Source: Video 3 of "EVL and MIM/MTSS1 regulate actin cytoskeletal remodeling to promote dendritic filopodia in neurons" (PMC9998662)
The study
The authors grow primary mouse cortical neurons in culture and film dendritic filopodia, thin actin-rich protrusions from dendrites that can become synapses, to test what actin regulators, including the Ena/VASP family protein EVL, do in them.

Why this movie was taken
It compares living neurons from wild-type (WT) and EVL knockout (EVL KO) mice over a time course in culture. Rows from top to bottom: day in vitro 7, 9 and 11 (D7, D9, D11). Left half WT, right half EVL KO. Each condition is a pair of panels showing the same segment of dendrite: brightfield (grey) overlaid with mRuby2-LifeAct on the left, mRuby2-LifeAct alone on the right. LifeAct labels filamentous actin; its colour is coded by intensity (in the frames, dark through magenta to white, white brightest). Dendritic filopodia were imaged live by TIRF microscopy. One frame every 5 s for 5 min; printed clock 0 to 300 sec; playback 10 frames per second. Scale bars 10 µm.

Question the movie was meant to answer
Do the shape, length and movement of the protrusions along dendrites differ between WT and EVL KO neurons, and does any difference depend on days in culture?

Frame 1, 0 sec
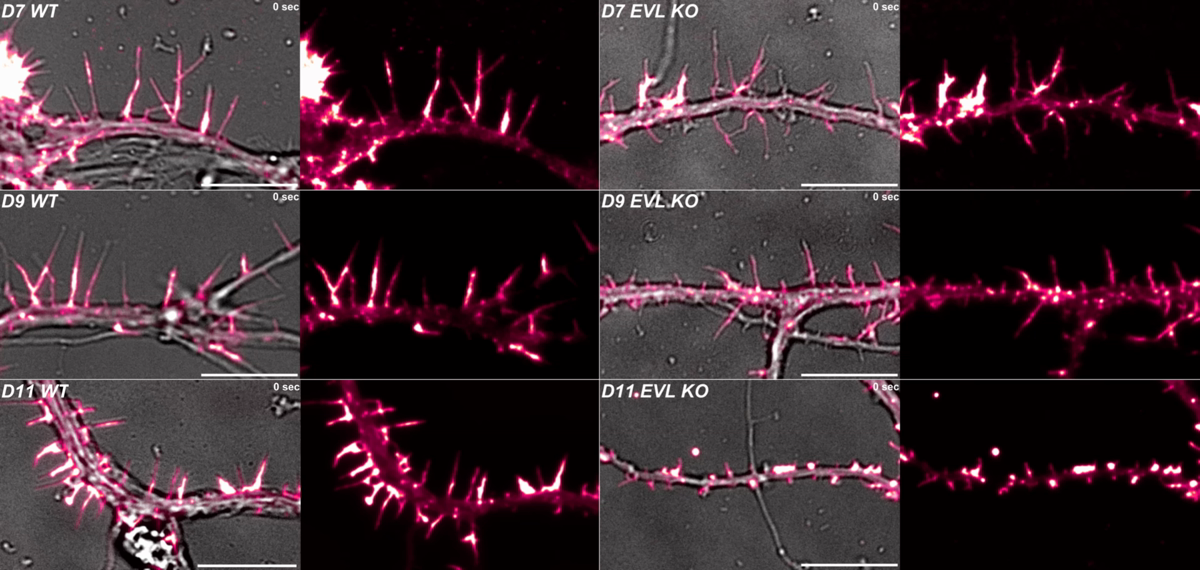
Cortical dendrites send out filopodia, thin protrusions that can contact passing axons and sometimes mature into spine synapses. Each is held up by filamentous actin, reported here by LifeAct, and its length depends on the balance between assembly, mainly at filament barbed ends near the tip, and retrograde flow and disassembly. In other systems, Ena/VASP proteins such as EVL gather at tips, speed barbed-end elongation, hold off capping proteins and help bundle filaments. The movie asks what filopodia do without EVL, and whether this changes as neurons mature.

At the start, the D7 and D9 WT dendrites carry long, mostly straight filopodia, several microns in length. LifeAct is often densest in the lower shaft and thins toward the tip, so more filaments probably pack the base; some filopodia fork. The D11 WT dendrite has a crowded set of shorter, actin-rich protrusions, perhaps on the way to becoming spines. The D7 KO dendrite still makes long protrusions, so EVL is not essential for initiating them, but many look thin, curved or branched. Those at D9 are mostly shorter, and at D11 actin sits largely in stubs and puncta close to the shaft. Each panel is a different dendrite, and one frame cannot show motility, so these differences are provisional.

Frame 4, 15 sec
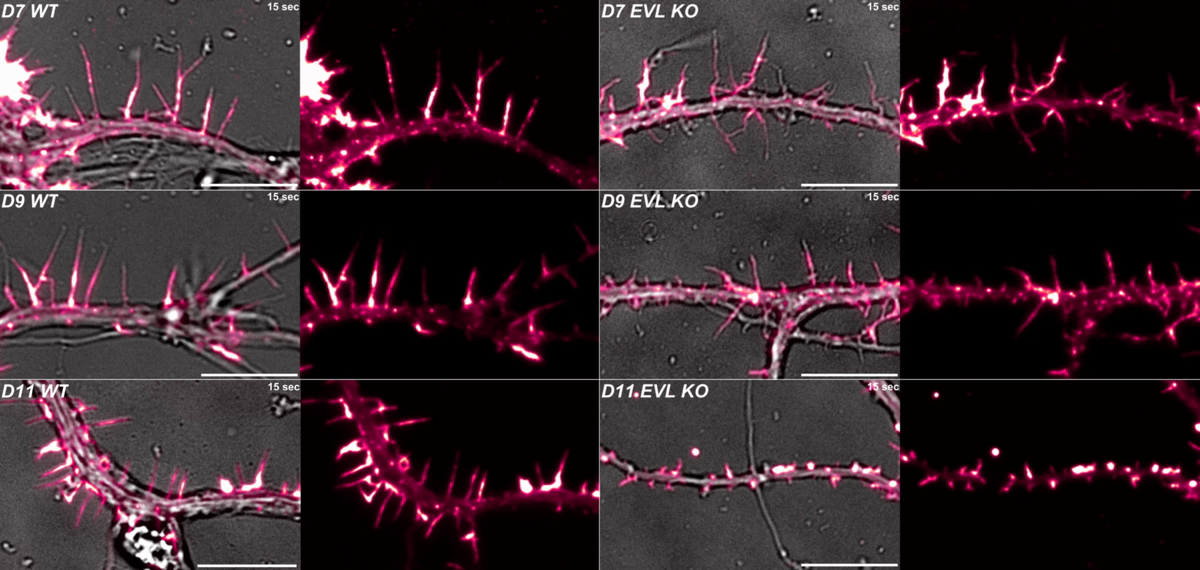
Over these 15 s the filopodia mostly hold their place while their actin and posture are remodelled, most obviously at D7 and D9. On the D7 WT dendrite, the forked filopodium keeps both arms, but LifeAct in its upright arm falls to about a third while the side arm stays labelled. On the D9 WT dendrite, an actin-rich protrusion beyond the branch point dims. These shafts may be losing filaments, but TIRF sees only the layer next to the glass, so they may simply have lifted away.

The clearest movement is in the D7 KO neuron. The actin-rich left-hand protrusion carries a long, blurred, unlabelled free end, at least 8 µm long, which swings from upright to lying along the dendrite as LifeAct reaches a little further up the column below it. The free end is probably waving in the medium above the TIRF layer, so LifeAct shows only the lower part of this protrusion. Sweeping of this kind is known in filopodia of other cells (PMC8960877), and here it persists without EVL.

The D9 KO and D11 KO protrusions barely move; the D11 puncta stay put, though 15 s is too short to compare genotypes.

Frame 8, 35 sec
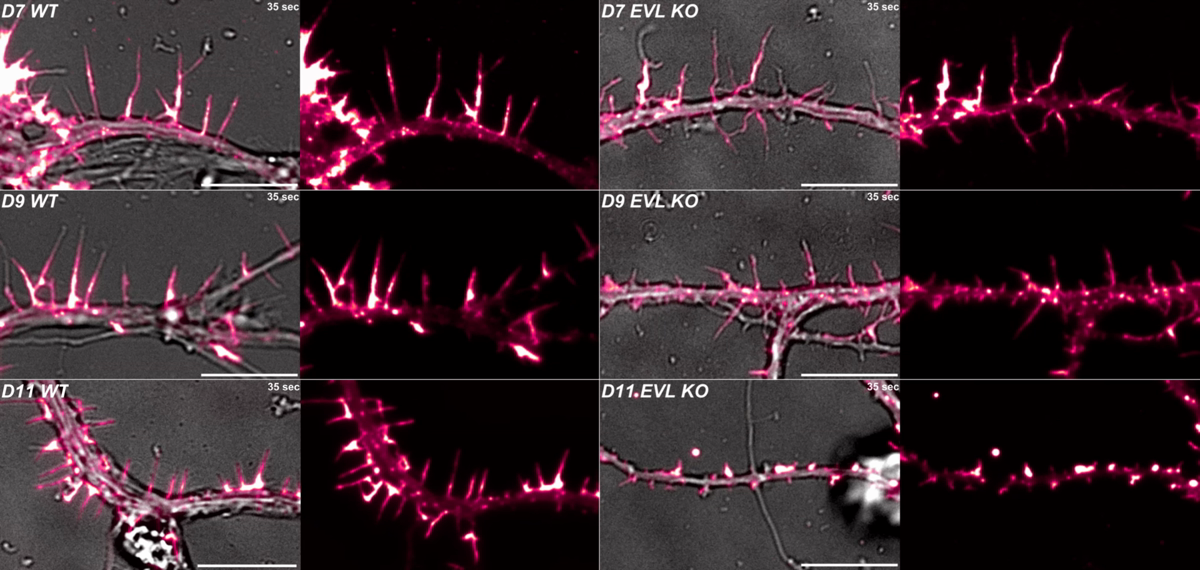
Filopodia keep redistributing actin along shafts that mostly stay rooted. On the D7 WT dendrite, LifeAct builds up where the forked filopodium and its oblique neighbour share a base, while the side arm of the fork dims but keeps its brightfield outline. That fits retrograde flow into the base or new assembly there, though a distal part lifting out of the TIRF layer would look similar. Bases also brighten at D9 WT, and at D11 WT the compact actin patches on the right-hand branch spread into a row bearing finger-like protrusions.

In the D7 KO neuron, the unlabelled free end of the actin-rich column swings to the opposite side, then stands upright and hooked, with less of it visible than at the start. It therefore behaves as a free end waving in the medium, perhaps already being drawn in. The kinked, branched central protrusion straightens.

At D9 KO, the densest actin spot disperses while its neighbouring protrusions persist. D11 KO stubs change shape, and one gathers actin into a wedge, without obvious elongation: actin turns over there too. The D11 KO panel is also dimming overall, which could be bleaching as much as filament loss.

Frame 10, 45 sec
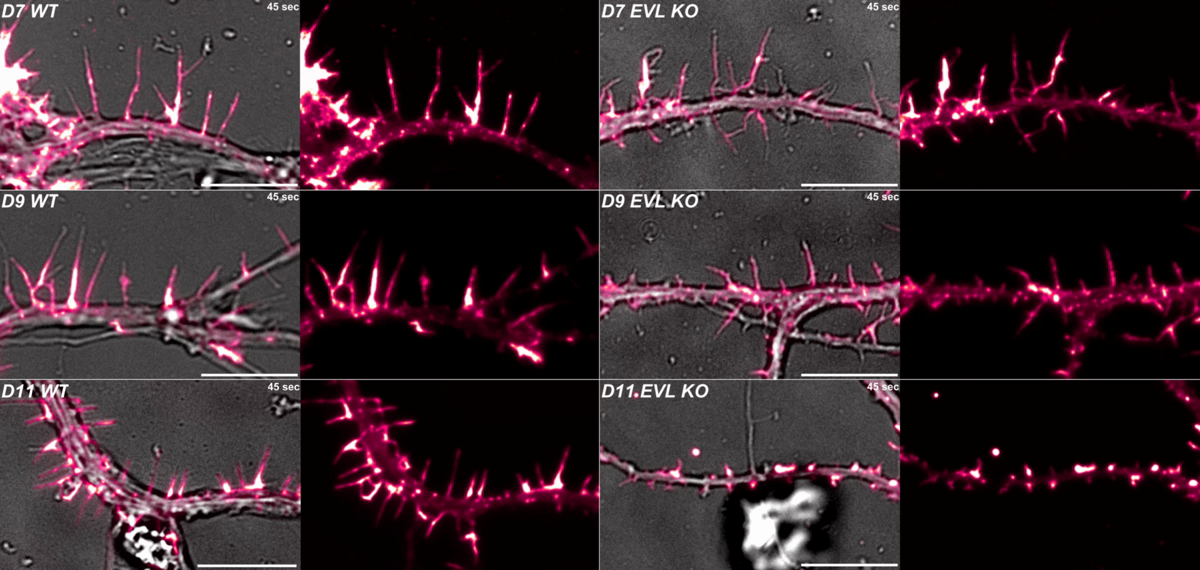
Filopodia keep moving actin along their shafts within seconds, with little net change in length. At D7 WT the second long filopodium loses its dense base and thins, while its broad-based neighbour keeps its actin. At D9 WT the thin filopodium before the branch point gathers LifeAct into a knob partway up, perhaps a local filament tangle or a fold. The compact patch on the dendrite's lower edge shrinks to a hooked strand. At D11 WT the right-hand row breaks up into discrete actin-rich bases, as finger-like protrusions near the bend brighten.

In the D7 KO neuron, the free end above the actin-rich column bends over into a tight loop close to the column's top, so this protrusion is folding or being reeled in rather than just waving. The central protrusion that had straightened kinks again and its lower shaft dims, which may mean a less rigid bundle, though TIRF depth could contribute.

At D9 KO, actin reconcentrates near the branch, so its earlier dispersal was transient. D11 KO puncta hold position as unlabelled debris drifts past; the dendrite does not visibly respond.

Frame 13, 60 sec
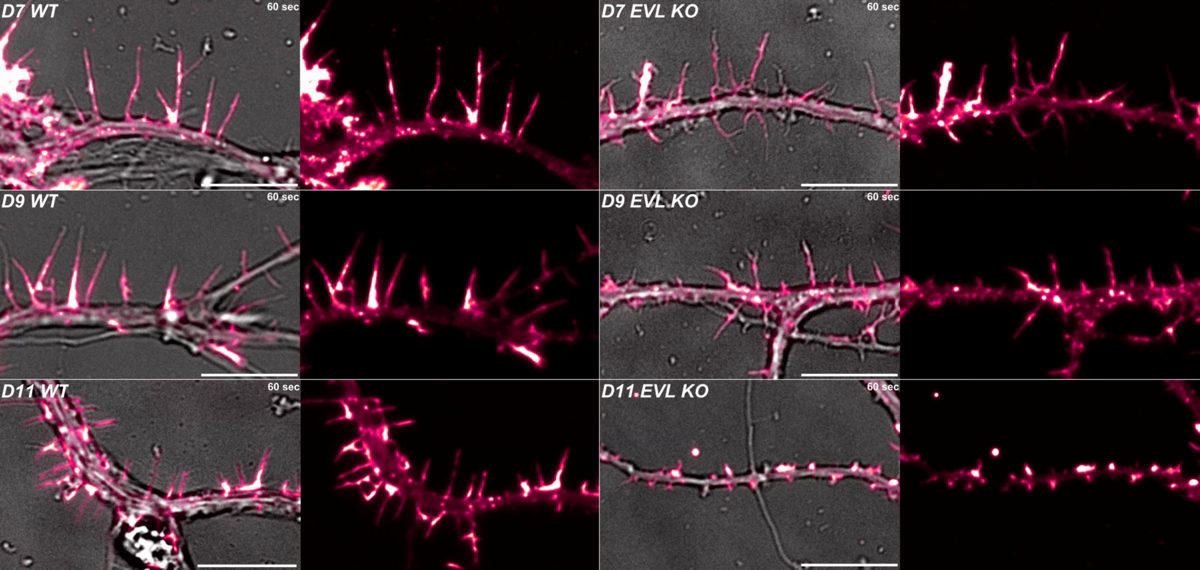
Filopodia continue to exchange actin without much change in length, with one exception in the KO. In the D7 KO neuron, the long free end above the actin-rich column is gone from brightfield by 60 s: its loop tightened and shortened over about 15 s while the column below grew thicker and more strongly labelled. Reeling in or coiling, with its actin packed into the column, would explain both; lifting fully out of focus is less likely because the loop shrank step by step. The central protrusion straightens again and its upper shaft dims, so kinking is reversible.

At D9 WT, the mid-shaft LifeAct knob stretches into a streak that sits lower in its filopodium than before, which favours a moving filament cluster over a fixed tangle. The hooked strand on the lower edge compacts again. At D11 WT, a protrusion on the right-hand branch brightens and seems to reach slightly further out, perhaps by barbed-end assembly, while the fingers near the bend dim.

At D9 KO, LifeAct thins near one protrusion's tip while the brightfield outline persists, so distal filaments may be lost before the membrane retracts. D11 KO puncta stay put.

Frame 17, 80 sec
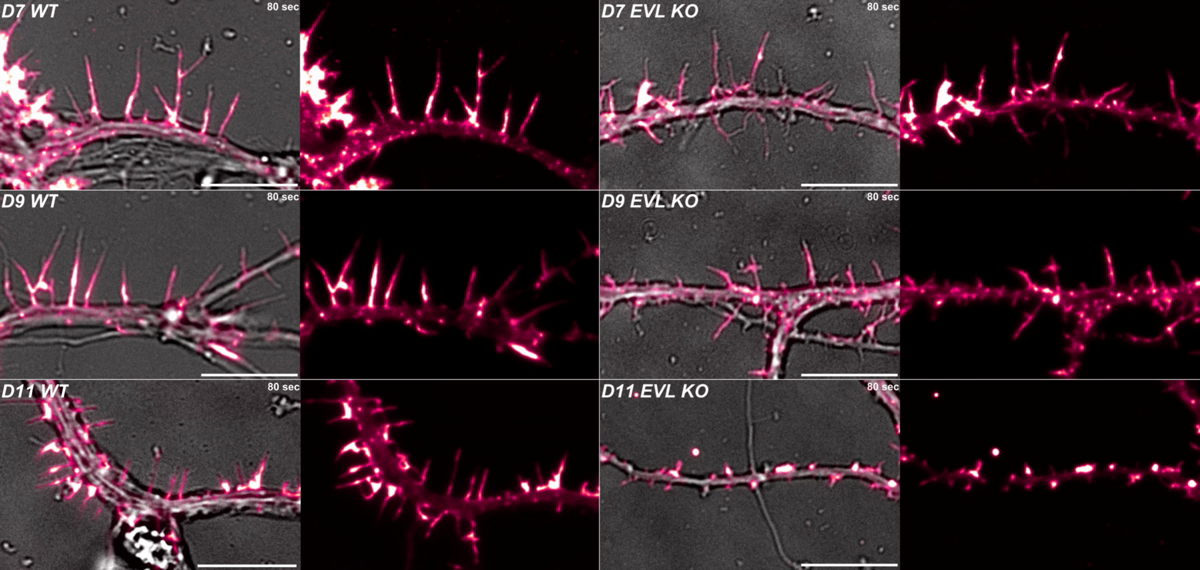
Filopodia now show actin moving steadily toward the dendrite. In the thin D9 WT filopodium before the branch point, the LifeAct streak descends from about 3.5 µm up at 40 s to the lower shaft by 80 s, close to 3 µm per min, while the shaft stands. Rearward flow of a filament cluster explains this better than an unfolding bend. The tallest filopodium, and a stouter one nearer the branch point, lose their broad, dense bases without collapsing. On the D7 WT dendrite, LifeAct in the fork's faint side arm recovers over about 10 s, probably by filament refilling or settling toward the glass.

In the D7 KO neuron, the thick, strongly labelled column drops to a short wedge, with actin massed beside its neighbour. A thin brightfield spike still stands at nearly the old height, so actin has left the upper part while the membrane process largely remains; simple folding of the whole protrusion is unlikely.

At D9 KO, the upright protrusion near the branch gathers its LifeAct into a knob with side strands near its tip, probably a coil or a tuft of small branches, as actin at its base thins.

D11 WT's right-hand protrusions do not clearly keep elongating, and D11 KO stubs stay short.

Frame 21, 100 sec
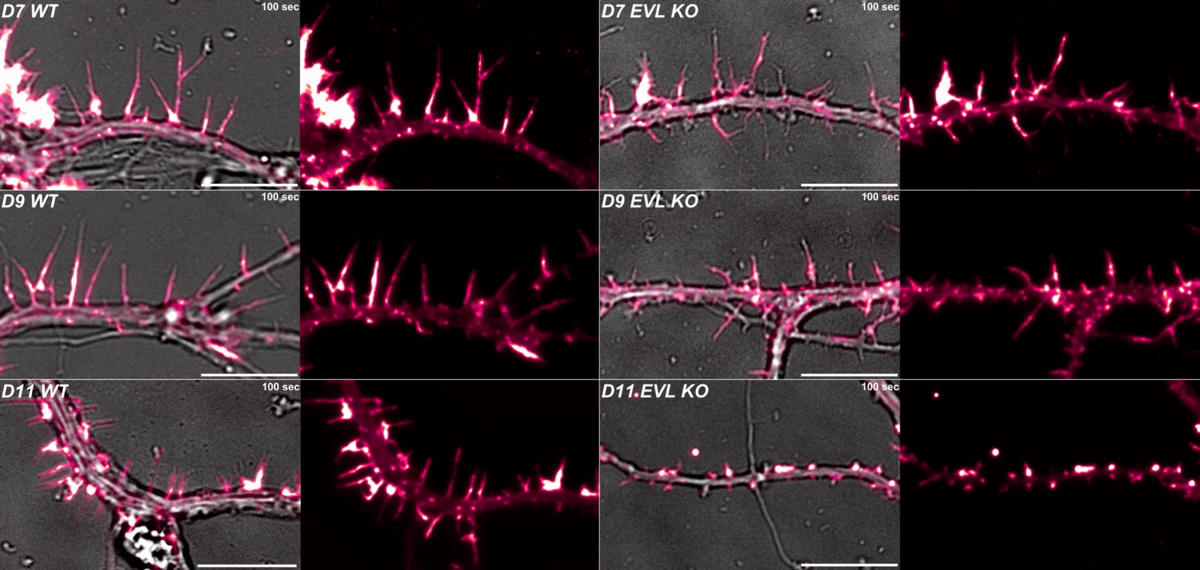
Filopodia are clearing and regathering actin while most shafts stay up. At D9 WT, the condensed streak in the filopodium before the branch point stops low on the shaft and is gone within about 15 s, leaving a thin, standing shaft. This fits rearward flow with disassembly near the base, and means dense actin there is not needed to hold the shaft up.

At D7 WT, the fork's side arm stays labelled, a short actin spike that has come and gone between the second and forked filopodia shows again, and the first filopodium bunches actin into a low-shaft knob. The large, spiky actin-rich mass at the end of this dendrite segment is advancing toward the first filopodium: its brightest area grows from about 14 to 19 µm² in 20 s and the gap between its lobes closes. It probably has a growth-cone-like, branched actin network, a different assembly from the neighbouring bundles.

In the D7 KO neuron, the wedge becomes a tall column again as LifeAct climbs into the spike that had stayed standing, so actin refills an existing process. At D9 KO, the tip knob is gone and actin gathers along the same upright protrusion near the branch. D11 WT actin concentrates in one larger right-hand protrusion, whereas D11 KO stubs still barely move.

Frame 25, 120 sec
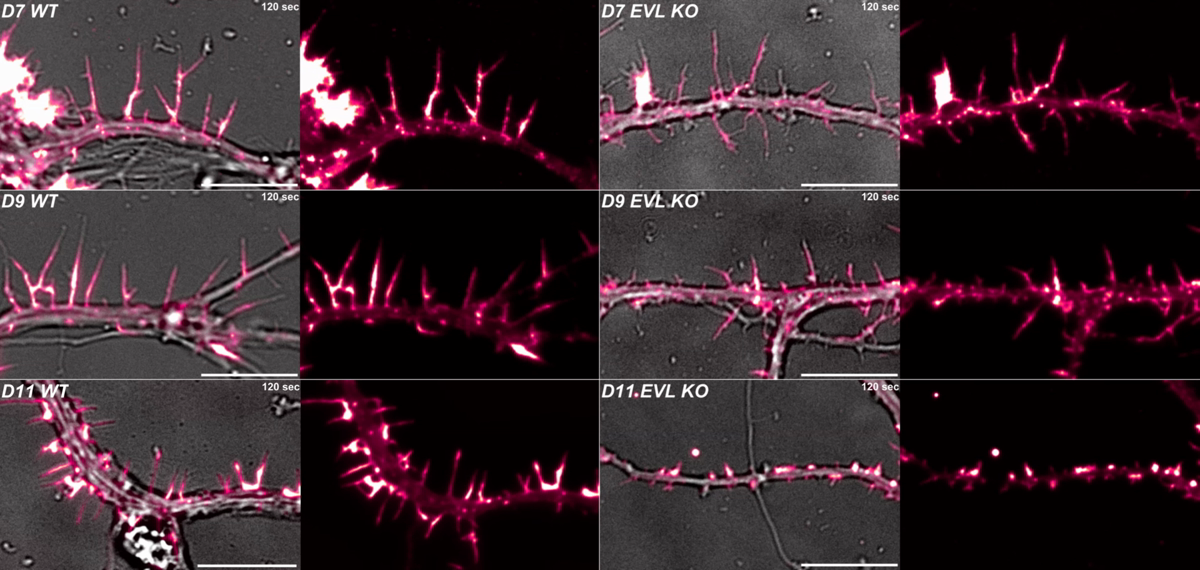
Filopodia are now filling with actin or clearing it individually, not in step along a dendrite. In the D7 KO neuron, LifeAct spreads up a filopodium beside the kinked central one and along two on the opposite side. Brightfield already showed much of their shafts, so filaments are probably refilling them, or they are settling into the TIRF layer; this is not simple elongation. It also means LifeAct alone can underestimate KO filopodial length. The neighbouring actin-rich column broadens into a block and bristles with short, unlabelled fingers, so it is sending out new processes without EVL. The central shaft kinks again.

At D7 WT, the first filopodium loses its low-shaft knob while the next gathers actin along its lower shaft. The forked one loses LifeAct beyond the fork and gains it below, consistent with rearward flow or distal lifting. At D9 WT, a thin bridge from the forked filopodium to a short post beside its stem fills with actin; the link was faintly visible before, so this is filling of an existing crosslink, perhaps a branch touching its neighbour.

D11 WT's large right-hand protrusion opens from a wedge into two prongs, suggesting its actin has reorganised into separate bundles. D9 KO actin concentrates again at the upright protrusion's base. D11 KO stubs merely flicker in actin content and stay short.

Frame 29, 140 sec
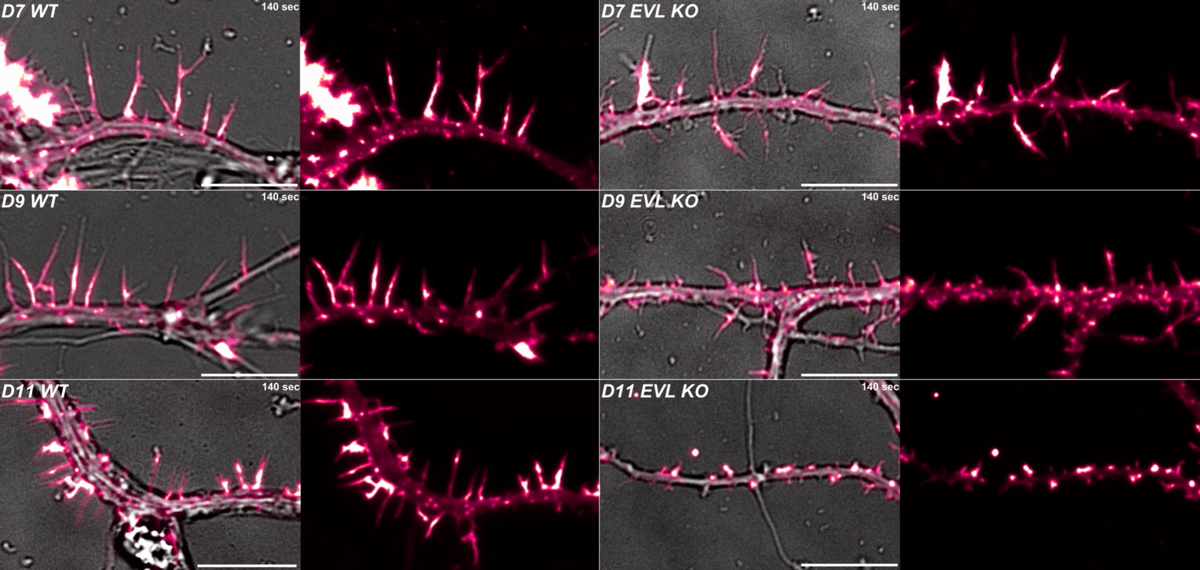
Individual filopodia are still filling with actin while their neighbours clear. The strongest change is in the D7 KO neuron. One of the two opposite-side filopodia thickens over about 10 s into a densely labelled shaft and then begins to reach further out, while the other fades in LifeAct. Filament assembly or bundling without EVL could explain this, as could unfolding or settling into the TIRF layer. The central kinked filopodium concentrates actin in its upper shaft as its lower shaft thins, so actin here does not simply drain toward the dendrite. The nearby block narrows to a column again.

At D9 WT, the bridge between the fork and the short post survives but thins, so the link outlasts its actin. At D7 WT, two shorter filopodia lose their low knobs as LifeAct spreads along their shafts, and the actin-rich mass keeps advancing. D11 WT's two-pronged protrusion thins at its shared base, leaving more separate bundles.

D9 KO's upright protrusion near the branch loses its dense base, while a tall neighbour gathers actin near its tip. D11 KO stubs remain short and rooted.

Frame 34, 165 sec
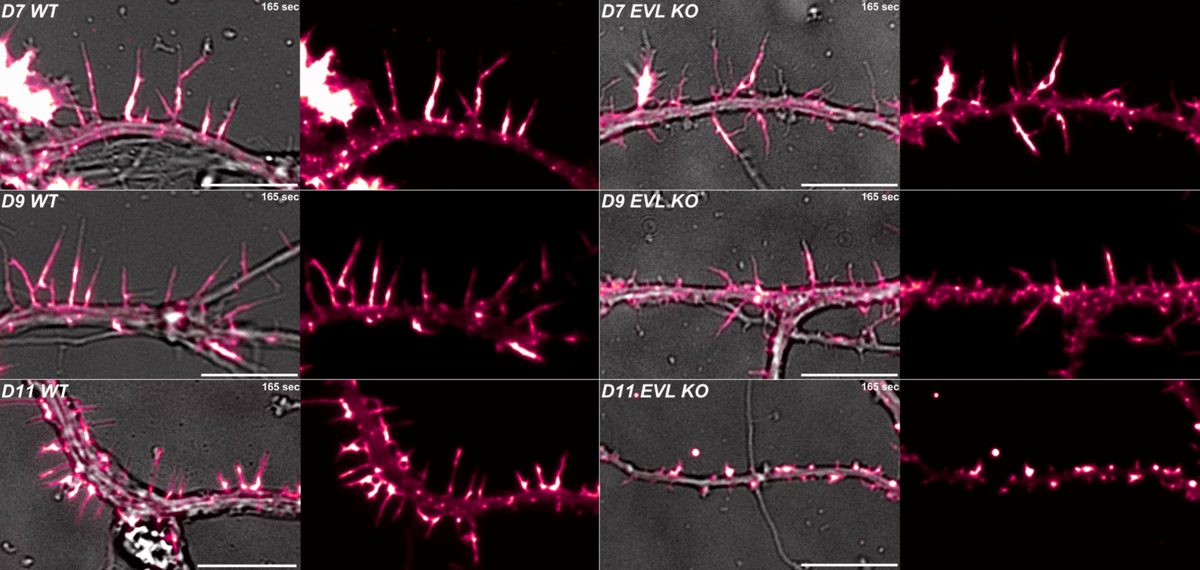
Filopodia are extending and refilling existing processes. In the D7 KO neuron, the dense opposite-side shaft straightens and lengthens from about 6 to at least 8.5 µm within 15 s. Most of the new length shows in brightfield with little LifeAct, trailing off out of focus. So fast an advance suggests a coiled end unrolling, perhaps with some assembly, and it shows that this KO filopodium can become as long as any WT one here. Its faded neighbour regains actin, so that loss was reversible.

On the D7 WT dendrite, LifeAct leaves the upright arm of the forked filopodium while the side arm brightens and actin gathers below the fork. Brightfield still shows a thin upright shaft, so this is not branch loss; the arm has lost filaments or lifted. Its neighbour rebuilds a dense lower shaft and gains a small basal spur, and the actin-rich mass has advanced to about 25 µm². At D9 WT, the compact lower-edge patch narrows into an oblique rod, while the bridge persists.

A tall D9 KO protrusion changes from knobbed to straight as LifeAct spreads along its shaft, showing that EVL is not essential for filling a long filopodium at this age. D11 KO stubs stay short; D11 WT right-hand actin returns to broader bases.

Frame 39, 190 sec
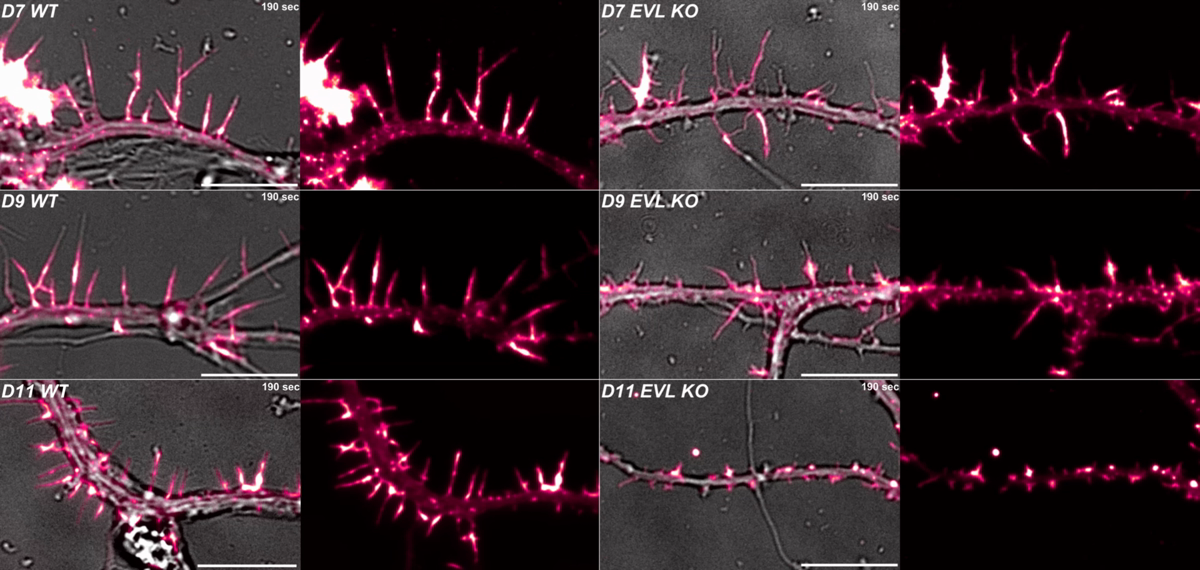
Neighbouring filopodia are exchanging roles as actin-rich and actin-poor shafts, most strikingly in the D7 KO neuron. The densely labelled opposite-side filopodium fades within about 15 s, while its previously dim neighbour fills into a long, curved, dense shaft. Filaments probably turn over independently in each, although settling and lifting within the TIRF layer could look similar. Either way, dense filling without EVL is transient and recurrent.

At D9 KO, the tall filopodium that had filled evenly condenses its LifeAct into a knob on its lower shaft, with a faint brightfield outline above. This fits rearward flow with distal filament loss, or coiling, more than simple retraction.

At D7 WT, the second filopodium loses its broad base but stays tall. The forked one kinks briefly and straightens, and LifeAct returns to its upright arm, so the loss from that arm lasted only about 30 s. The short spike beside it fills with actin and starts to lengthen. At D9 WT, the bridge strengthens into a clear crosslink, and actin gathers mid-shaft in the tallest filopodium. At D11 WT the shared base of the right-hand prongs thickens; D11 KO stubs dim without lengthening.

